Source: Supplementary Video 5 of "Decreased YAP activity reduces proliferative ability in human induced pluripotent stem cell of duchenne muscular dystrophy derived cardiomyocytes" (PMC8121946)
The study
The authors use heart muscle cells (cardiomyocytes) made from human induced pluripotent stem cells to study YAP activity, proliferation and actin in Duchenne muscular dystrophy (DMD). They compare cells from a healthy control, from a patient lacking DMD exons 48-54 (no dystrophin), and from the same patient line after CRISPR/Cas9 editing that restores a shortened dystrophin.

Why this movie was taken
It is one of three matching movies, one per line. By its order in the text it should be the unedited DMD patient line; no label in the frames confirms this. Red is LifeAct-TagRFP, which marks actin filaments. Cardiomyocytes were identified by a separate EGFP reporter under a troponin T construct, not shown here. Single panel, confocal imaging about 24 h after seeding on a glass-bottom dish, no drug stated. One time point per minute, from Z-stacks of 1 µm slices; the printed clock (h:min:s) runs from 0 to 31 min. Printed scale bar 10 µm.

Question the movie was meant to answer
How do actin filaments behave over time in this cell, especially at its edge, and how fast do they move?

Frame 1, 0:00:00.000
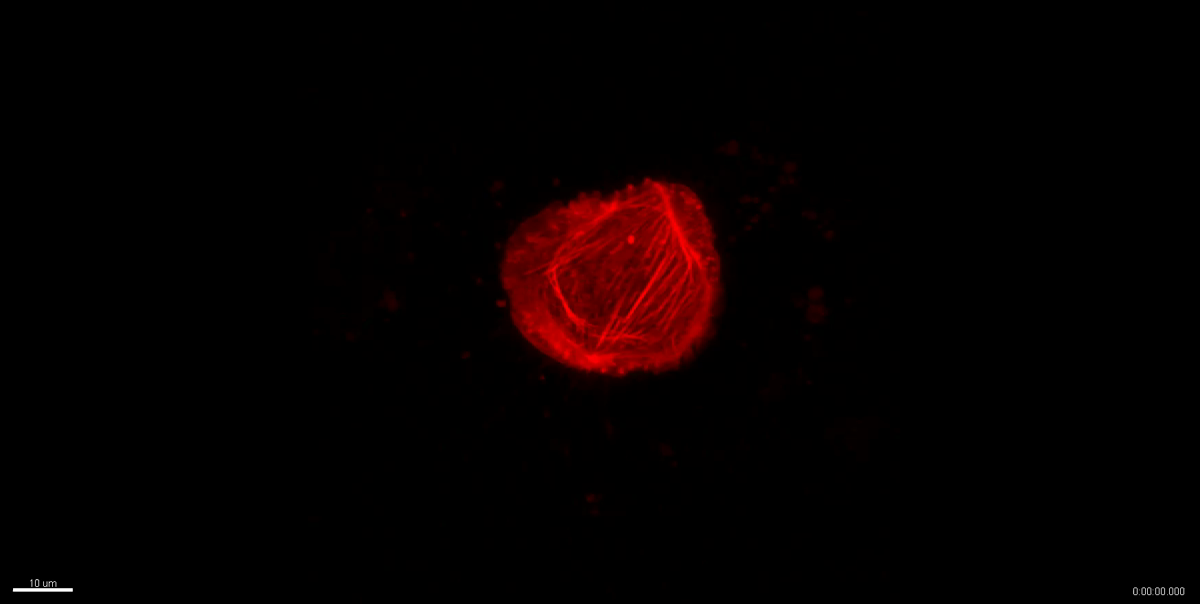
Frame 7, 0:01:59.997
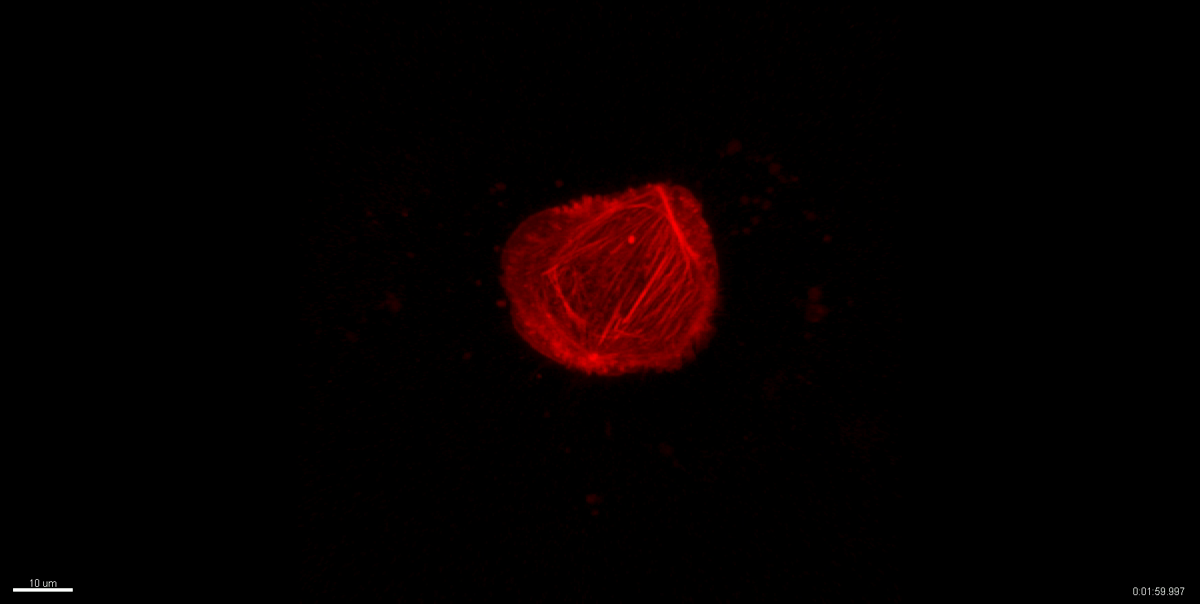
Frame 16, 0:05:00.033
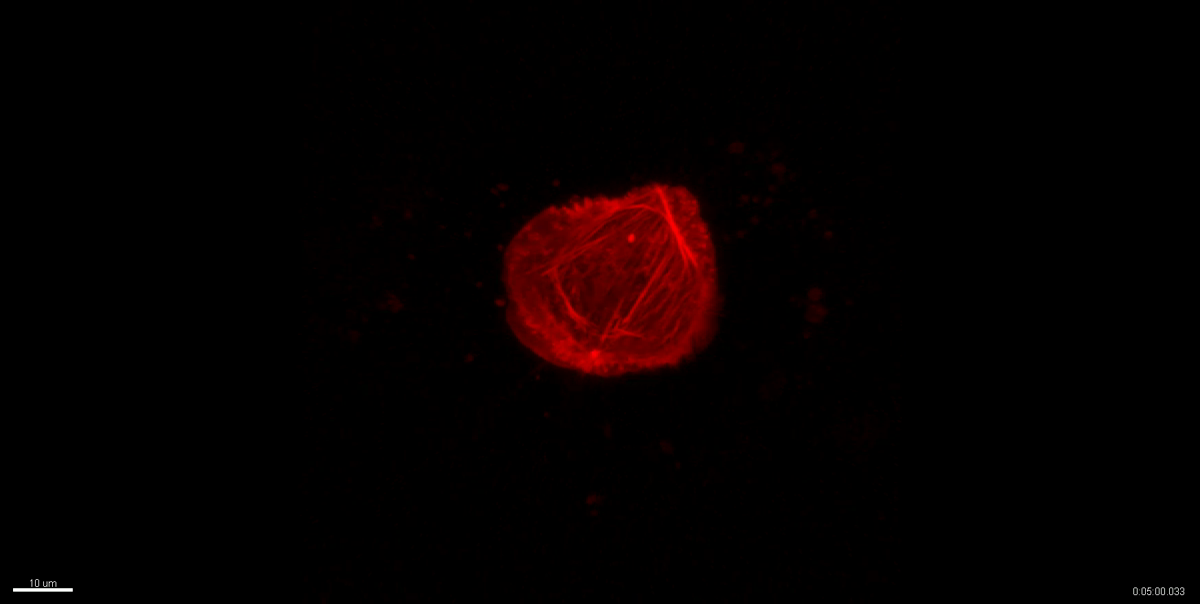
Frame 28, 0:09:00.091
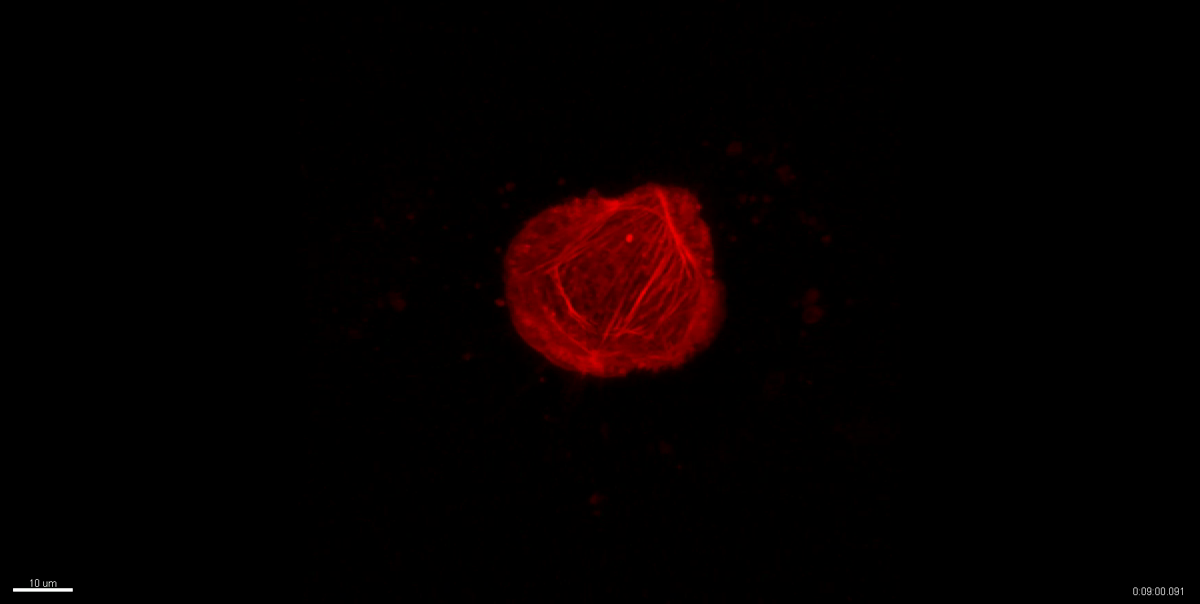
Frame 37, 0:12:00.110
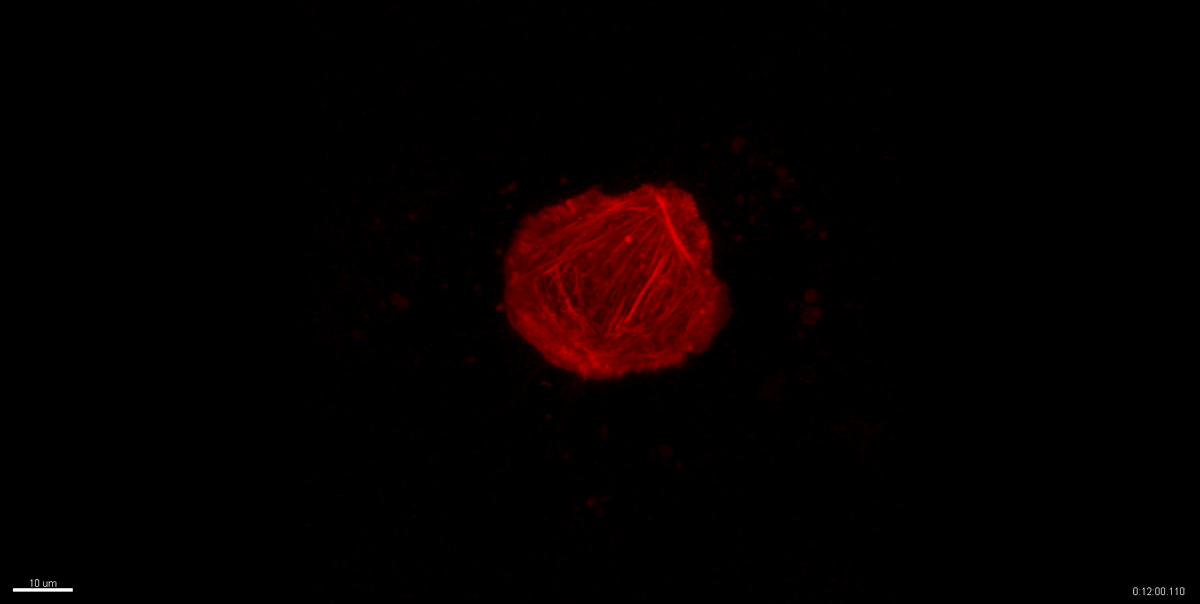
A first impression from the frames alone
Particles up to about 15–20 µm beyond the cell move toward it on two opposite sides while the cell barely spreads. Seen: between 0 and 30 min the left particles shift toward the cell and the right pair shifts the opposite way, also toward the cell, each by a few micrometres. The particle below moves mainly sideways, and the upper-right group hardly converges. A single stage shift cannot give opposite displacements. Known: contractile cells drag soft or loosely bound matrix inward. Inference: the particles may sit in a thin compliant coating that the cell pulls mainly along one axis. If so, the nominally rigid glass is mechanically soft for this cell, which matters when actin tension and YAP are compared between lines.

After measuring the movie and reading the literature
Specks beside a heart cell creep inward
Glowing specks to the left and right of one heart muscle cell creep a few micrometres toward it in half an hour while those above and below do not, but this one movie cannot tell whether the cell pulls a soft coating or the specks ride on unlabelled neighbouring cells or thin fibres.

Red specks surround a round cardiomyocyte, presumed to be the DMD line. The first reader saw those on the left and right shift toward it and asked whether the cell pulls a soft coating.

The tests that would decide this could not be run: there is no brightfield or membrane channel, no labelled coating, no myosin inhibition and no cell-free control area. The cause is therefore untested.

The motion itself is real. Leaving out the two closing frames, which loop back to the start, and counting the right pair as two particles, 5 of 6 particles on the left and 4 of 5 on the right move inward; 0 of 6 above and below do. The far-left specks travel 3.1-4.0 µm and the right pair 2.4-3.1 µm the opposite way, steadily over 30 minutes. Left-to-right distances shrink 5-6 µm in 71-77; top-to-bottom distances do not. The tracker passed still and contracted controls. Drift, rotation and uniform scaling fail; a one-axis strain fits best but still misses by about 1.4 µm per component. The cell's area grows 4%.

Evidence on the coating is mixed. In favour, the pattern is tidy and one-axis, and the dish carried 1% Geltrex. Against, inward motion does not fade with distance, as it should for an anchored elastic layer. This is weaker than a first look suggested: strict near-left values are 0.45, 2.19 and -1.05 µm, the right side is flat, and the trend with distance is not significant in the looser set or after merging repeats. Two diffuse patches near the right pair hardly move. In Movie 1, 4 of 5 measured pairs of specks approach each other with no labelled cell between them, and one pair separates. Movie 3 shows no clear convergence; three others have too few specks.

LifeAct labels only some cells, with many untagged troponin T cells nearby, and averaged frames show haze and thin fibres around this cell. My best guess, about 45%, is that specks ride on dim or unlabelled neighbours. Reeling-in along thin fibres gets about 22%, a dragged coating about 20%. The two-sided symmetry counts against the neighbour reading.

The paper does not mention or plot these specks in the parts I viewed. The nearest opened work measures DMD cardiomyocyte force with beads in gels (PMC8452491). New here is only a slow one-axis drift around one cell on coated glass. It does not show that glass was soft for this line.

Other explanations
1. Compliant Geltrex layer pulled by this cell mainly along x: about 20%. For: 1% Geltrex-coated dish; 9 of 11 side particles inward; inward x strain with outward y strain, as a sheet squeezed along one axis could show; steady course. Against: no decay outward, 1.4 µm non-affine residuals, one near-left particle moving away (x465,y355, -1.05 µm), nearly still patches near the right pair, and similar convergence without a visible cell in Movie 1. A stiff detached sheet could slide without decay, so this does not exclude it. 2. Specks reeled in along thin processes or retraction fibres of this cell: about 22%. For: radial fibres at lower left and a fan at upper right. Against: none seen reaching the far-left group or right pair. 3. Fluid flow, settling or unseen contacts: about 12%. Against: smooth, opposed courses. 4. Drift, rotation, zoom or tracking error: about 1%. Against: fits and controls; the cell does not shrink.

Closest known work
PMC8452491 (opened; nearest): force of DMD iPSC-cardiomyocytes from beads in 10 and 35 kPa hydrogels. Same: particles outside a DMD cardiomyocyte shift as it pulls. Different: deliberate elastic gel, beating contractions. What would be new is slow one-axis drift of specks on coated glass, seen round one cell with cause untested. PMC8121946 (source, opened): same cell, actin flow inside only. PMC7617726 (opened): migrasomes remain on the substrate along retraction fibres and can be taken up by other cells; a candidate identity for the specks, not shown here. PMC6834294 (abstract only): contractile cells tear and remodel soft Matrigel into networks. PMC6750930 (abstract only): macrophages leave membrane particles on the substrate as they move; those are ~30 nm.

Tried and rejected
Translation, rotation, uniform scaling and affine fits. Loop frames excluded. Zero-shift and 5% contraction controls passed. One frame per minute was used because two of three are near-duplicates. Of 108 peaks, 21 passed cross-checking; many in the upper-right cluster swapped. Rejected after rechecking my own table: that near-left particles hardly move (only 2 of 3 strict ones do), that the upper-right group is plainly incoherent (most looser tracks there go inward), and that inward motion rises with distance. Not tested: motion of the haze, about 1 grey level above background; strain axis against the actin cable axis; Movies 7 and 8.

